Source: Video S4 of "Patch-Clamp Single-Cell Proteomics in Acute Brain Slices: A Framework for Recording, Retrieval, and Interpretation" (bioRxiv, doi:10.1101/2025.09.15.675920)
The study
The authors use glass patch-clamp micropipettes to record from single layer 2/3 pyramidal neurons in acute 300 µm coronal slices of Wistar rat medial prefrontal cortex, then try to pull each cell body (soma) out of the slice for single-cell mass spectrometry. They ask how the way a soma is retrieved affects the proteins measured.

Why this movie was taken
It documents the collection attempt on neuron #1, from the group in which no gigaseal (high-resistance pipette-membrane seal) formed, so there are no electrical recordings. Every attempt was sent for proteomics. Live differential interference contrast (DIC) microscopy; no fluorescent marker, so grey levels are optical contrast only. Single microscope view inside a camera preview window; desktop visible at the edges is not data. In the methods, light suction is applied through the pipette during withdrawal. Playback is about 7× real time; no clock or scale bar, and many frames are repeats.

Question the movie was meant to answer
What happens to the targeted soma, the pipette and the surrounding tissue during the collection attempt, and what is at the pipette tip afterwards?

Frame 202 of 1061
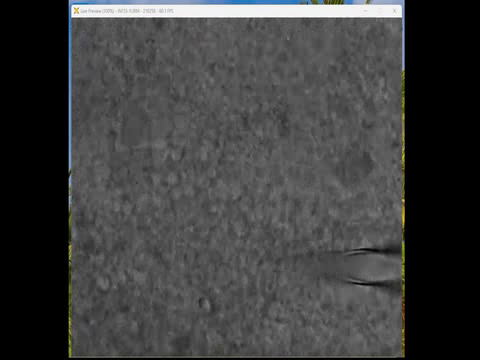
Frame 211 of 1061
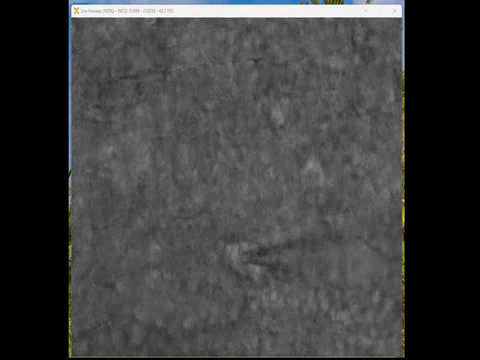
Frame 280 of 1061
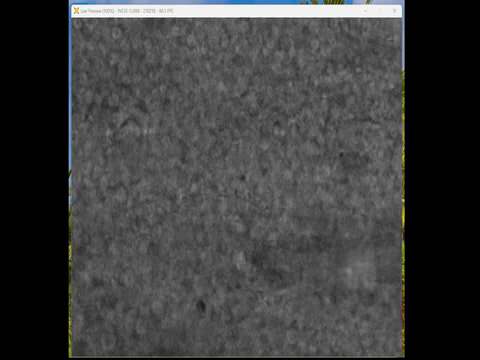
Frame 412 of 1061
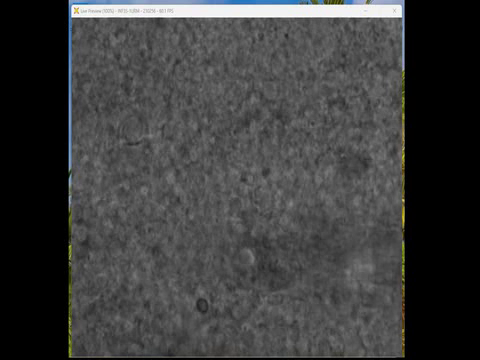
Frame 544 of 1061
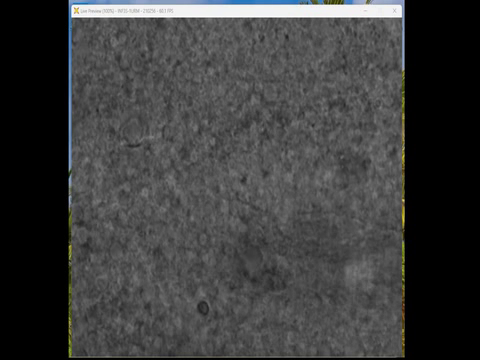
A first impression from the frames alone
The soma follows the glass upward without a gigaseal, about one step behind the tip. Seen: a small dark-rimmed body marks the same level in 202 and 412-544. At 202 this level cuts sharp glass walls, while later it contains the oval and no sharp glass. At 423-453 the tip is in focus higher up with only a small bright bead at its mouth, and the oval lies deeper. Established: a gigaseal normally supplies much of the mechanical grip. Inference: the repeated lag fits a soma hanging below the mouth, joined by a small drawn-in patch or neck. A sub-gigaohm contact may therefore be mechanically strong enough to lift a soma through neuropil.

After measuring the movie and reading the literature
Pipette lifts a neuron with surrounding tissue
In one movie, a cell body that never sealed tightly to the glass rises as the pipette is withdrawn, but the brain tissue around it rises by a similar amount, so the movie does not show the glass pulling the cell through still tissue.

The tests that would settle the mechanical claim (force, pressure, seal resistance and a membrane dye) cannot be run on these movies. One test came out against part of the claim: within the slice, the soma's measured rise is not clearly larger than that of its surroundings.

The first reader proposed that a neuron's soma follows the pipette upward, one step below the tip, without a gigaseal, and so that weak contact can lift a soma through neuropil. I gave each frame a focal depth from distant tissue texture; three regions agree. The sharp tip sits near depth -2, then 4, then about 6. Near depth 4, frames 291-307 show glass and frames 473-501 an oval without sharp glass. Matching an oval-centred patch to earlier sweeps gave an upward shift in 12 of 12 frames up to 621, then failed at 625-631. A discrete ovoid finally leaves on the tip. So something below the tip rose with it, in one cell and one movie.

The frame 202 comparison is wrong, because that plane cuts the shank. The bright bead exists before retrieval, so no neck is shown. The lag also appears in one gigaseal movie, neuron #4, and in Figure 3B, so it is not a sign of a missing seal.

Tissue rises as well. At 28-70 px from the tip it is raised 1.3-1.8 units in all six late frames, less at 70-150 px, and not beyond; seven null frames show no such gradient. The oval's summed rise is about 1.5-2.9 units. My earlier by-eye figure of about 4 was too generous, and I withdraw the claim that the soma slid through the tissue at depth. Separation happened by frame 815, after a mound of tissue had come above the slice. The same test in the gigaseal movie was inconclusive, so lifting of tissue cannot be tied to seal state. A small unidentified body stays deep at 603-617.

My reading, with cause untested, is that suction holds a soma still rooted in tissue, and both are drawn up. The paper already reports this retrieval without a gigaseal, and soma pulling by suction with a seal is known (PMC5509708). Only the graded lifting is new here. Figure 7 marks GJA1 only in neuron #1 of 12, which adherent glia could explain, but this sample's greater protein depth explains it equally well. It is a technical caution, not a discovery.

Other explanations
1. Only focus moved: excluded (<3%); texture fixes the focal depth and null frames show no gradient.
2. The rise is tissue tenting with the soma as passenger, at least until the surface: about 50%. For: equal size of soma and tissue rise. Against: the soma ends on the tip with no textured mass visible from 815, so it separated from tissue eventually.
3. Only a fluid pocket or fold rises: about 7%. A discrete ovoid emerges, but a smaller elongated body remains deep at 603-617 while a disc lies above at 621-635. It could be a remnant, cavity, other tissue or lens effect, so complete retrieval is unproven.
4. The lag is special to a missing seal: not supported. In S1 the tip is sharp at 371-377 (z 3.5-3.7) and the soma at 383-391 (z 1.8-2.1), the same arrangement with a gigaseal (1 movie).
5. A drawn-in membrane neck: cannot tell; none is resolved.
6. A tight seal formed late in withdrawal: about 15%; no trace. Patch-seq reports seals rising above 1 GOhm during retraction.

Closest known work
Nearest: the source preprint (opened; PMC12458218 is its PMC copy, not opened separately). It reports the same cell retrieved without a gigaseal. What remains as new: only the measured, distance-graded rise of tissue in this one movie.
PMC5509708 (opened): hippocampal somas pulled from mouse slices by gentle suction and checked to be free of glia. Same act; differs in keeping the gigaseal.
PMC8428855 (opened): Patch-seq nucleus extraction by slow retraction under negative pressure, with membrane stretching. Same slow pull; differs in whole-cell access and in extracting the nucleus.
PMC8055713: search opening only.
Searches covered titles and abstracts of open papers only, so absence is weak evidence.

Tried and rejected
By-eye rise of about 4 units and the resulting claim that the soma slides through neuropil: withdrawn, automatic patch matching gives 1.5-2.9 against tissue 1.3-1.8. Oval contrast peak: dominated by the tip. Frame 202 as key comparison: cuts the shank. Mouth bead as membrane patch: present before retrieval. Matching within 30 px of the tip: outliers, few patches. S1 tissue lifting: inconclusive; good matches show no gradient at 305-323, small near-far differences at 343 (+0.26 against -0.21) and 405 (+0.84 against +0.13), none in the near ring at 411 (+0.06), and too few patches elsewhere. S2 registration disconnected; S3 not clearly one-dimensional. A first combined run returned no output.

